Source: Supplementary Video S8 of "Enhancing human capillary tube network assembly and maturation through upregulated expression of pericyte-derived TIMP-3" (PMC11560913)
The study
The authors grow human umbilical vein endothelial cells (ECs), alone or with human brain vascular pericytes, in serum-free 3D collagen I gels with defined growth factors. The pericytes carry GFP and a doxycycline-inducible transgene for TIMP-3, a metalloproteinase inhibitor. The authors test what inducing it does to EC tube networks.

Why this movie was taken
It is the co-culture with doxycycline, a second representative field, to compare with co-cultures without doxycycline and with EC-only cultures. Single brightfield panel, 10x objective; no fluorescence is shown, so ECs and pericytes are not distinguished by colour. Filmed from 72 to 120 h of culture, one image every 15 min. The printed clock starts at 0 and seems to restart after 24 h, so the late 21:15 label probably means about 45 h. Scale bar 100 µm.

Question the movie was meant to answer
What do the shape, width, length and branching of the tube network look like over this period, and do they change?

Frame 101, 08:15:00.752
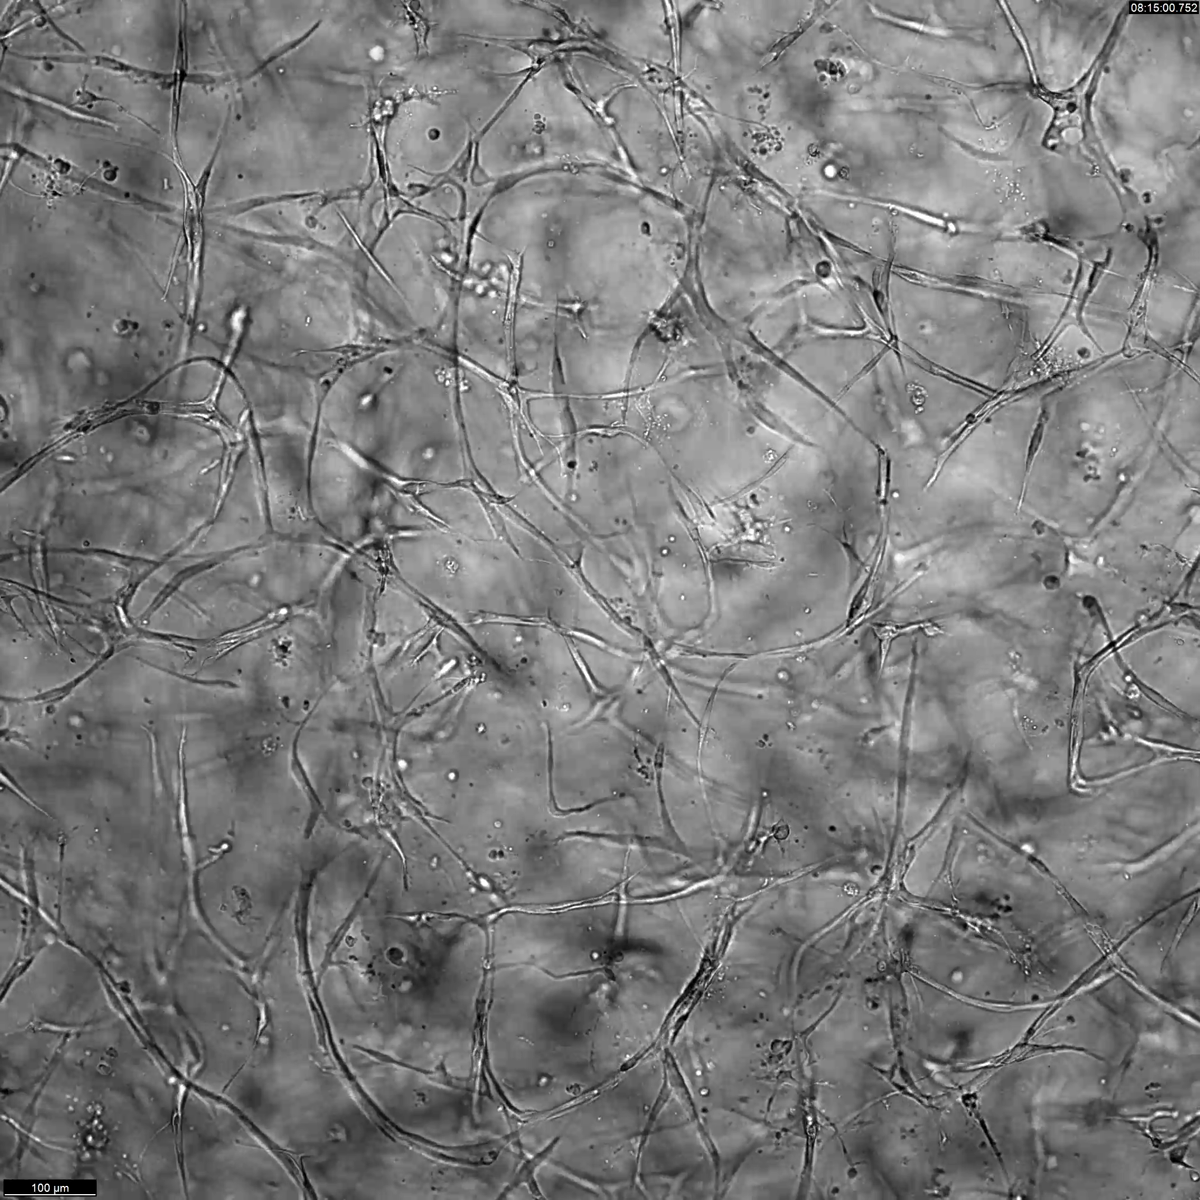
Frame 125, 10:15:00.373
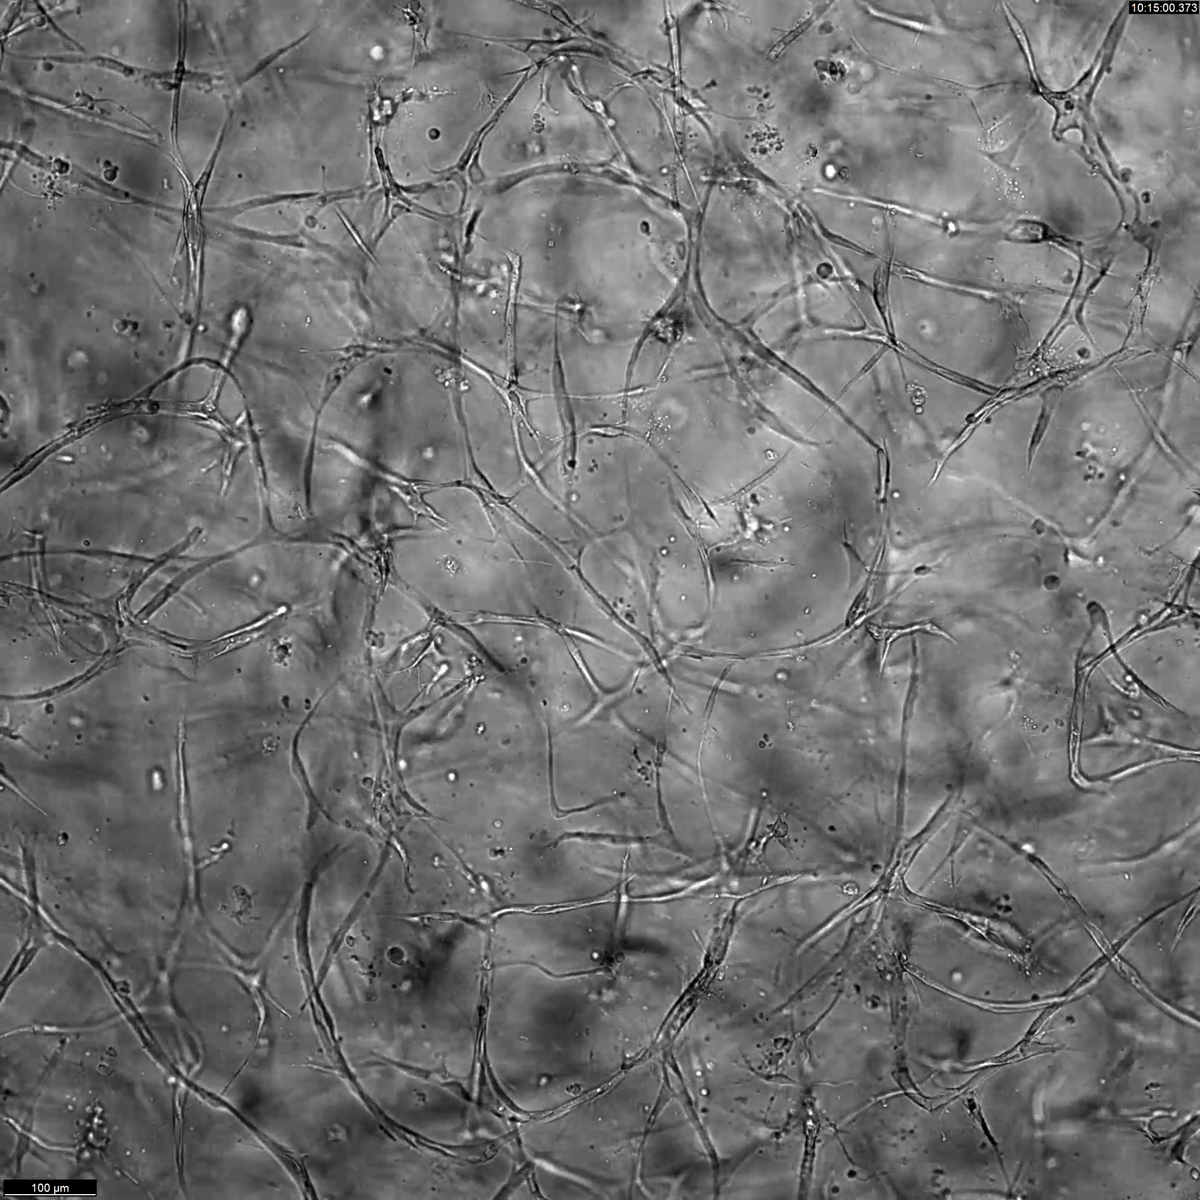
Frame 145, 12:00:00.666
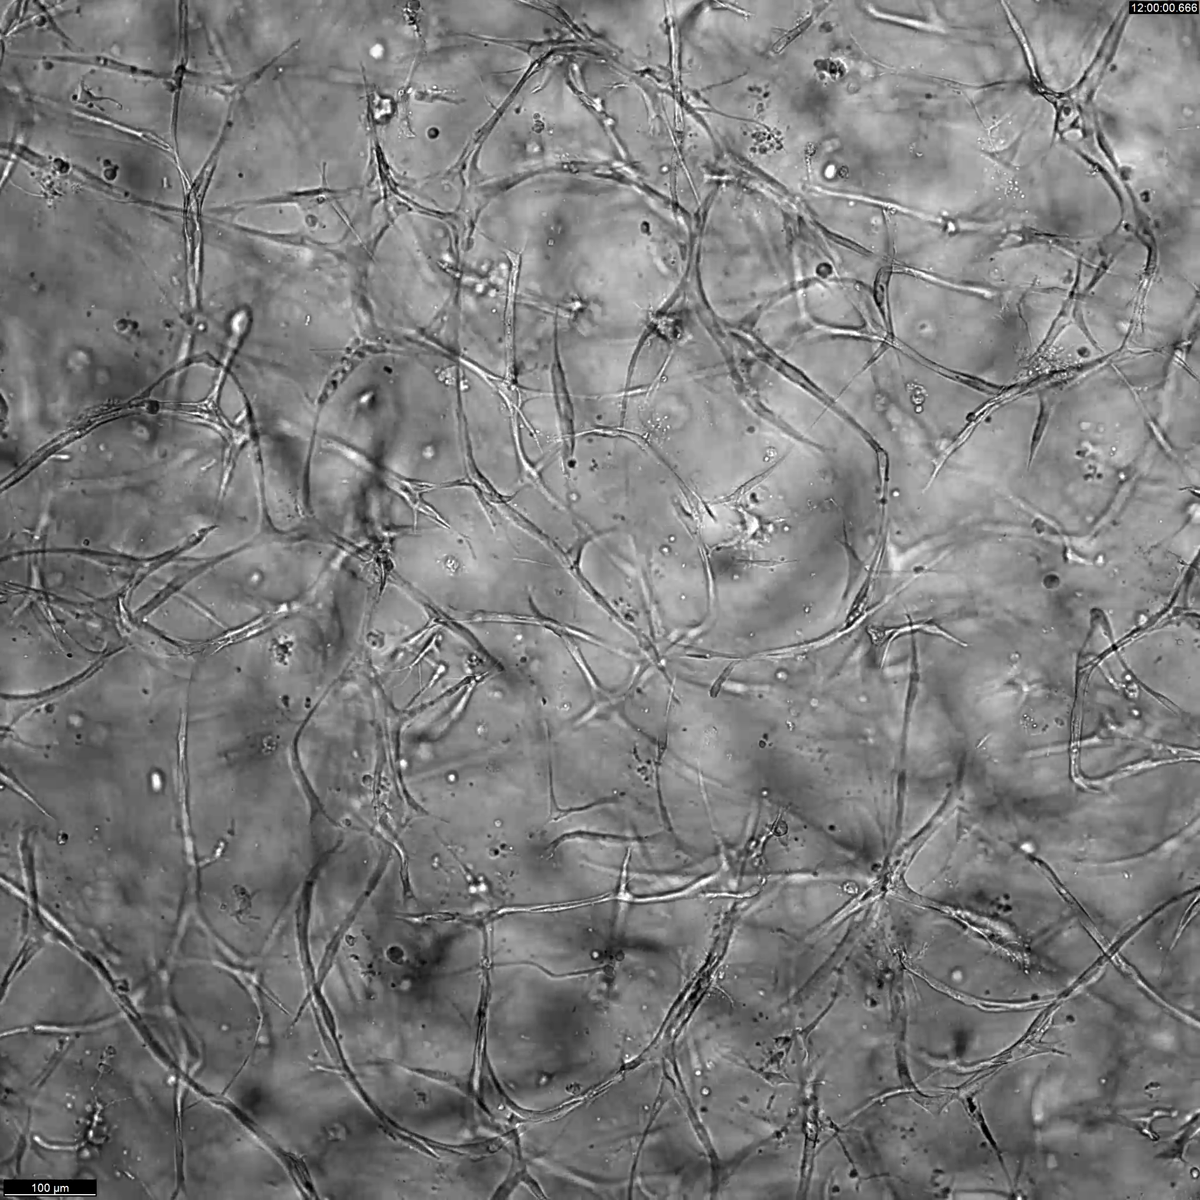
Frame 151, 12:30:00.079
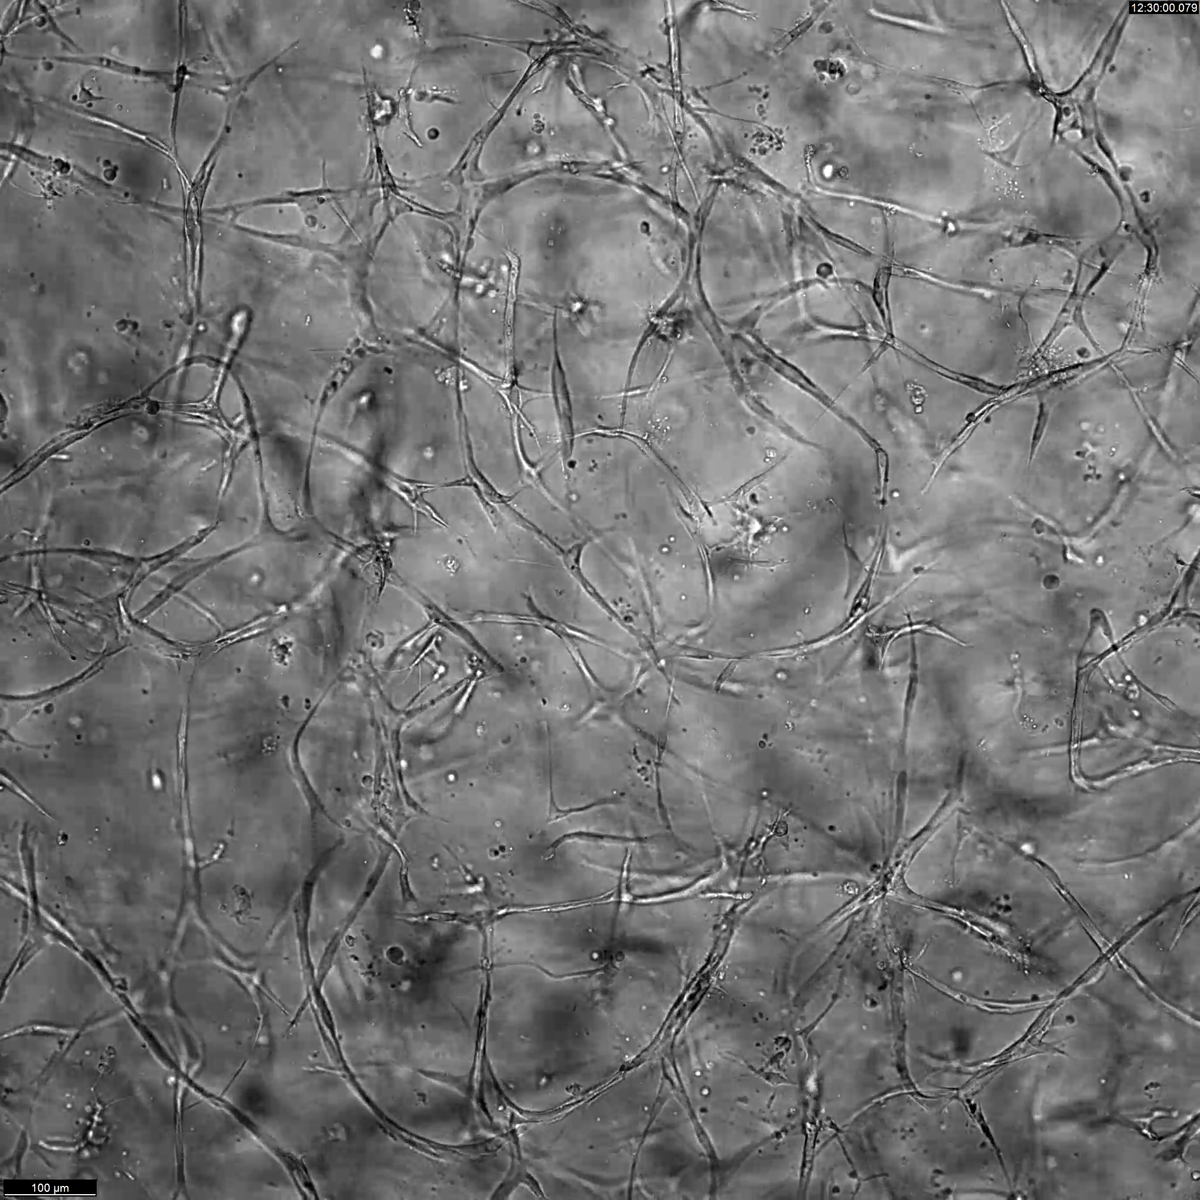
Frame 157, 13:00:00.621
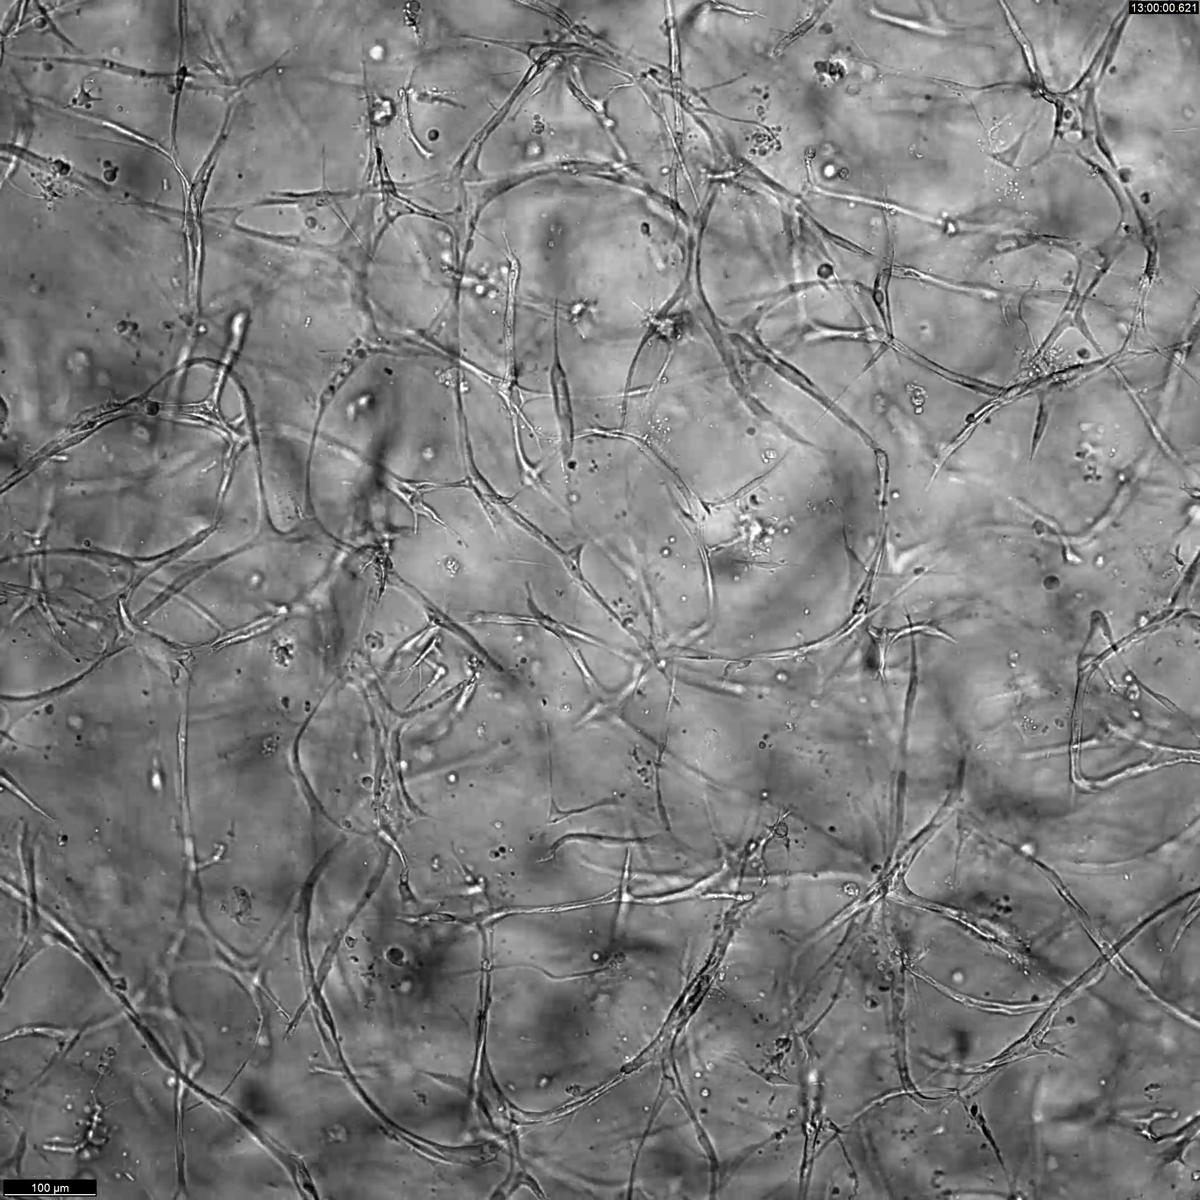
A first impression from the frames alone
Calibre of one tube follows its connection history: wider after its lower end joins, slimmer after its upper end lets go. Seen: the diagonal is a thin strand (about 7 µm in my notes) when its tip reaches the trunk stump near frame 101. It then reaches about 13 µm by frame 145 and about 20 µm by frame 241, with paired edges and a paler core. It loses its upper junction before frame 295, is still wide just afterwards, then slims to about 16 and 13 µm. Neighbouring tubes do not follow this cycle. Inference: joining at both ends may allow a lumen to open or bring in extra cells, and losing one end may let it partly collapse. There is no flow here, so pressure or cell supply would have to come from the cells themselves. This is a single tube, and a second cell joining and leaving or a shift in depth would look similar.

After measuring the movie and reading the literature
A tube widens and slims; cause untested
One thin vessel-like tube in a gel swelled about fourfold after its lower end touched a neighbour and slimmed after its upper end let go, but a second tube slimmed while seeming attached at both ends, so the link to connections is untested.

The tests that could show cause were not made. No event-aligned count across fields was done, controls were not scored, and the pericyte GFP movie was decoded but not examined before the calls ran out. What follows separates what is seen from what is guessed.

Seen: one tube of this movie changes calibre. In its lower half it is about 5 µm at contact with the trunk, 20.7 µm at frame 275 and about 11 µm at frame 425. The field is steady to 1.6 px at sampled frames, and both edges stay sharp as they part. The first reader's cycle stands; the remark that neighbours do not share it is untested, because tracking of two neighbours failed.

The order of events partly fits the proposed cause. Six of seven measured places widen mainly after the lower tip touches, and five of seven narrow in the interval after the upper end lets go. But one place near the upper junction had already reached 10 µm before contact, and the three upper places rise before the four lower ones, roughly 16 µm per hour, although not in strict order. This suits a stalk filling in behind a sprout tip. While the upper end was free, the place nearest it grew from 14 to 19 µm, perhaps because a dark body lay there. That body seemed to close the gap by frame 334-346, and the half-fall, nearly simultaneous along the tube at frames 400-418, came later. Simultaneity speaks against a single passing cell.

In S7, the same condition, two tubes picked by eye widened around or after bridging. One of them slimmed from 18.5 to about 5 µm while apparently attached at both ends; the other had begun widening near its base before its tip arrived. Attachment is judged in projection. The lower arc of the main movie looks wider while its tip retreats (by eye). So three of three followed tubes widen around joining, but one slims with no visible loss, and no unjoined tubes were counted.

The source paper gives averages at 120 h in what I read and viewed. Figs 1, 5, 6 and Image2 were not viewed. Fluctuating sprout diameter in collagen is known (PMC8044977), as is lumen loss with detachment in vessels under flow. I favour ordinary sprout maturation and cell movement, without commitment to the cell type, and treat dependence on connections as an open, weakly supported idea.

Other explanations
1. Joining lets the tube widen and losing an end lets it slim (about 20%). For: order of events in 1 of 1 diagonal; widening around or after bridging in 2 of 2 S7 tubes; near-simultaneous fall. Against: the S7 diagonal slims with no visible loss (1 tube); one S7 arm and one place in the diagonal widened before joining; width at s=80 rose while that end was free (possibly a dark body); half-fall came after apparent recontact.
2. Widening needs joining, but slimming is unrelated (about 10%). For: all three tubes gained most width around or after bridging. Against: early base widening in the S7 arm and at s=80; the three were picked by eye and there is no count of unjoined tubes.
3. Focus or depth change (about 5%). For: single plane, no z-stack. Against: both edges part by about 15 µm and stay sharp.
Whether a second endothelial cell or a pericyte overlies the strand cannot be told in brightfield; it is compatible with the best explanation and rivals 1 and 2.

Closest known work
Nearest opened: PMC8044977 (keyword passages). Endothelial sprouts in 3D collagen; time-lapse kymographs show diameter fluctuating within hours, and diameter increase precedes lumen formation. Same: changing sprout calibre in collagen. Differs: 20-min frames over 8 h plus daily images, no pericytes or TIMP-3, no alignment to joining or detaching. Left as new: one tube followed through gain and loss of a connection without flow, a description only.
PMC4401640 (keyword passages): regression as anastomosis in reverse, stenosis then retraction, cells migrating to neighbours. Differs: in vivo; narrowing precedes detachment, whereas here the tube is widest near detachment.
PMC3795766 (keyword passages): new connection, then lumen collapse and detachment of a neighbouring branch in zebrafish with flow.
PMC8380458, PMC4401649: search abstracts only, not opened.

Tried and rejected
Drift or repeated frames as the cause: rejected. Focus: unlikely, not excluded. Tracking of the lower arc and arch followed wrong lines; those numbers are not used. S7arm s=.4 (frames 190-220) and s=.15 (frame 520) drops are track jumps. S7arm s=.15 rose from 4.3 to 14.7 µm and fell to 9.8 by frame 390; attachment then was judged by eye only. S7lr varied between about 5 and 14 µm; its connections were not scored. Checks failed (memory, missing library).
Tests the claim needs and that were not run, with no calls left: width aligned to every joining and detaching event in all fields, with unjoined tubes as controls; GFP in S10; EC-only and no-doxycycline movies. Lumen marker and z-stacks are not in the data as supplied.
Changed from the first version: the travelling front and pre-contact widening are narrowed, and the simultaneous half-fall is added.

